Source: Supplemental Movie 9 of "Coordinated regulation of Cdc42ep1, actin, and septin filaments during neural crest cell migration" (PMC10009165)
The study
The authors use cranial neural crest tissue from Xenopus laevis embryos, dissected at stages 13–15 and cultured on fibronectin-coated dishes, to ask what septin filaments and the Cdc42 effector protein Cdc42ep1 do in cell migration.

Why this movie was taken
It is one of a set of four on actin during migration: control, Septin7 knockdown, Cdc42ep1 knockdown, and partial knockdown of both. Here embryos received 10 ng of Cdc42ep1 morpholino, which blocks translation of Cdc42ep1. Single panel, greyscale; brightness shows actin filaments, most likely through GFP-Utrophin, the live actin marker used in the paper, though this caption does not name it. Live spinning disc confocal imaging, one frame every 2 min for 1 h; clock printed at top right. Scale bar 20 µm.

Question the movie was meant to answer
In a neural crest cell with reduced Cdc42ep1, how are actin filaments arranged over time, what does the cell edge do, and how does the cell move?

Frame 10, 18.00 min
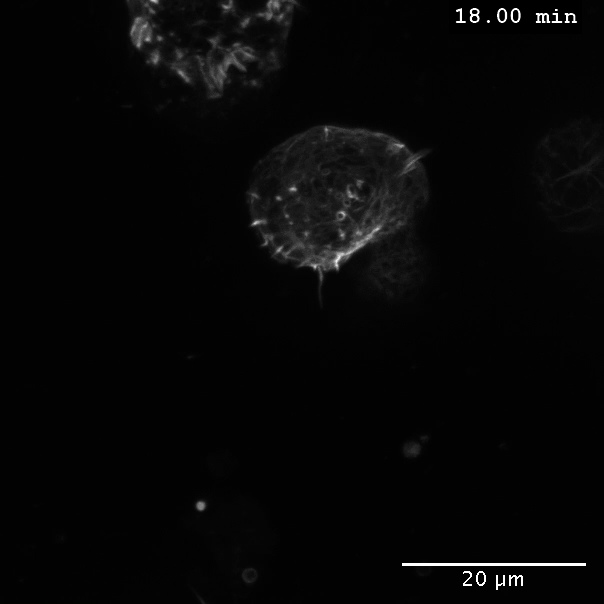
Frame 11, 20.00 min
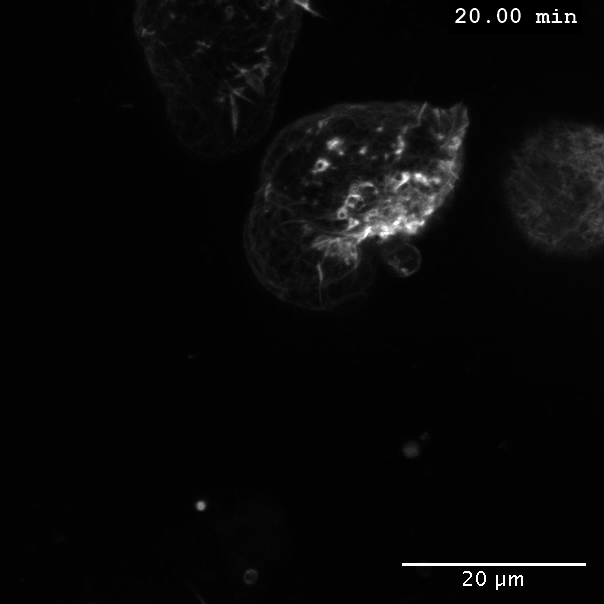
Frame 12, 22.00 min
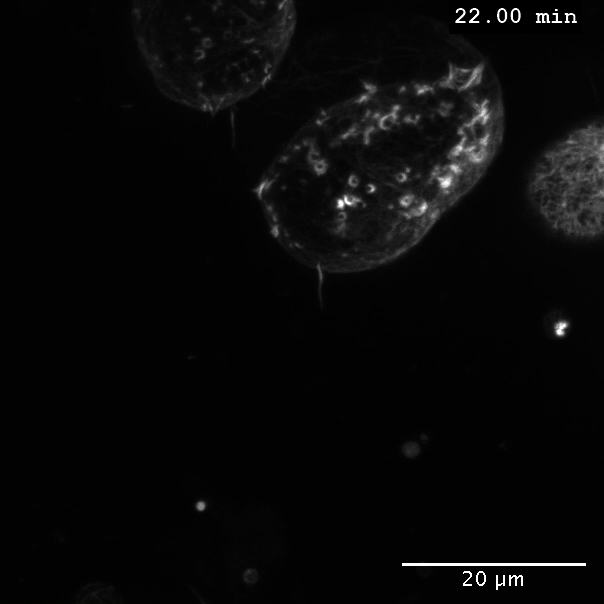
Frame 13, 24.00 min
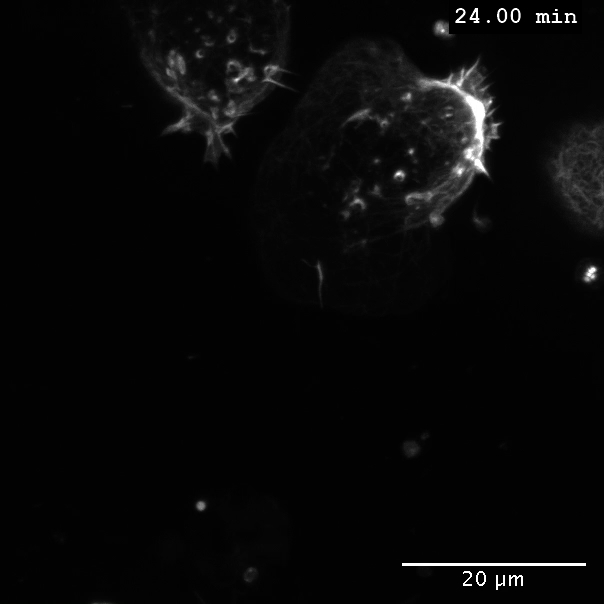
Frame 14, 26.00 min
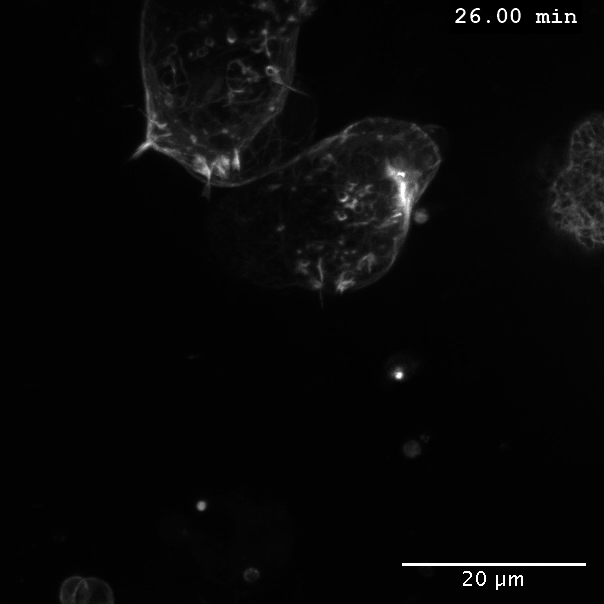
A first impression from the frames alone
Contraction and lobe positions seem to travel around the cell in partial laps, like the 'circus movements' of rounded amphibian embryo cells. Seen: the notes treat the reversals as alternation between flanks, but in order they look partly rotational. The densest actin runs along the lower margin at 18 min, lower right flank at 20, right at 22, upper right at 24, right at 26-28, over the top as a cap at 30, and in an upper-left patch at 32. The main lobe moves the same way: top at 22, upper left and lower left at 24, left at 26, lower left at 28, bottom at 30. From 44 to 50 min lobes seem to step the other way, from upper right to right to lower right. Established: dissociated amphibian embryonic cells can show a hyaline bleb circulating around the rim (circus movement), usually when poorly attached. Inference: lowering Cdc42ep1 may return a crest cell to this weakly adherent state, in which a cortical contraction or detachment wave circulates and changes handedness. That would explain a long path with little net gain. Steps of 2 min allow aliasing, so a random order is possible.

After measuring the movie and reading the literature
Blebs change sides often, without provable rotation
In one frog neural crest cell with reduced Cdc42ep1, blister-like bulges and the opposing actin-rich edge keep moving to new sides of the cell; one stretch looks like a partial lap, but the order over the hour cannot be told from random turning at one picture every 2 minutes.

What counts against the claim comes first. The decisive test of circus movement, imaging every few seconds, cannot be run on a movie with 2 min steps. Every rotation test that could be run on this single cell found no excess: best winding p 0.79-0.93, net winding p 0.28-0.99, and a healing-gradient measure that predicted only 11 of 30 next moves.

A spread neural crest cell normally holds one front and one rear. This Cdc42ep1-knockdown cell is rounded and throws out large, actin-poor blebs, while a dense actin crescent lies on the opposite side. The reader proposed that both travel round the cell, like the circus movements of dissociated embryonic cells.

The crescent does what was described in the chosen window: from 18 to 32 min its brightest point moves about 205 degrees counter-clockwise with one small back-step. The lobe is less orderly: a lower-left lobe is already present at 24 min and the dimmest rim angle jumps to and fro. The reverse travel claimed at 44-50 min is one clockwise jump. Crescent and lobe are opposite in every frame, so they are one observation.

Over the hour the crescent stays closer to its last position than shuffled frames would, 61 against 91 degrees. That is memory of position, not of turning direction, and edge displacement shows no such memory. Synthetic steady rotation was detected with power 0.80-1.00, but only 0.44-0.92 if it reversed every ten frames. Sustained rotation is unlikely; brief laps, or laps faster than 2 min, remain open.

The best hint of a circus-like process is that in about 6 of 31 frames a smooth, dim bleb lies beside or near one already lined with mesh. This was scored by eye without a null. Interior actin spots show no turning in 8 of 8 steps between 40 and 56 min, so the body was not spinning then. Contact with the upper-left neighbour, inside the reader's window, may steer the cell and was not tested.

Crescent steps over 90 degrees: 8 of 30 here, against 3, 1 and 1 of 30 in one control, one Septin7-knockdown and one double-knockdown cell. With one cell per condition, no cause can be assigned. Weak adhesion was not measured.

The paper already reports blebs, random protrusion orientation and changing direction, and Figure 6 uses this cell. Circulating blebs, disordered after ERM loss, are known in zebrafish progenitors. What remains new is only the angular measurement.

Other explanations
1. True circus movement, undersampled or in short reversing episodes (about 0.17). For: neighbouring lobes at different stages of cortex recovery in about 6 frames; by-eye newest lobe 215, 295, 20, 130, 230 deg at 52-60 min, 4 of 4 steps CCW, a stretch picked after seeing the data. Against: within-frame handedness predicts the next step in 11 of 30, persists in 11 of 30, and agrees with the preceding step in 18 of 30, about chance; no winding excess. Steps over 90 deg are alias-prone.

2. Steering by neighbours, e.g. contact inhibition (about 0.10 as sole cause). For: an upper-left cell touches or nearly touches this cell at 22-28 and 38-40 min and indents it at 26 min, inside the reader's window. Not tested statistically. Against: turning continues at 42-60 min without visible contact.

3. Whole-cell spinning (<0.03 for 40-56 min): 0 deg in 8 of 8 steps. Earlier frames untestable.

4. Focus or segmentation artefact (<0.03): lobes have outlines and meshes; angles are uncertain when polarity is weak.

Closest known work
Nearest opened: PMC10009165 (source), same cell: blebs, random protrusion orientation, changing direction. Left as new: only the angular numbers.
Nearest for circus movement: PMC2994655 (opened): isolated zebrafish prechordal plate cells on non-adhesive substrate; some blebs 'propagated around the cell circumference by asymmetric assembly of the actin cortex at the bleb neck'; ERM-deficient cells have larger, more frequent blebs and less coordinated circus movements. Same: large blebs, disordered positions after a cytoskeletal perturbation. Differs: species, cell, gene, substrate, and propagation was seen directly.
PMC5010735 (opened): blebbing marks tumbles and reorientation in zebrafish mesendoderm. Differs: in vivo, not crest.
PMC9337749, PMC3989058, PMC3863412 (opened): keyword searches gave nothing on circulating blebs.
Cohen et al. 2018: not found in two searches, not read; may already describe these blebs more fully.
PMC3877381: opening of abstract only; contact inhibition in Xenopus crest.

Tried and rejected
Automatic largest-component segmentation jumped to neighbours; replaced by seeded watershed. Profile cross-correlation for a mean rotational shift: asymmetry t = 1.45, sign persistence 17 of 29. Within-frame handedness: 11 of 30. A combined power and body-rotation script returned no output; redone as checks. Edge-displacement cross-correlation has a small peak near -60 deg (0.20), clockwise and so opposite to the reader's main direction; its significance was not obtained. The 52-60 min CCW run was picked after seeing the data. By-eye lobe angles were not scored blind. Control outlines were automatic, with some errors.

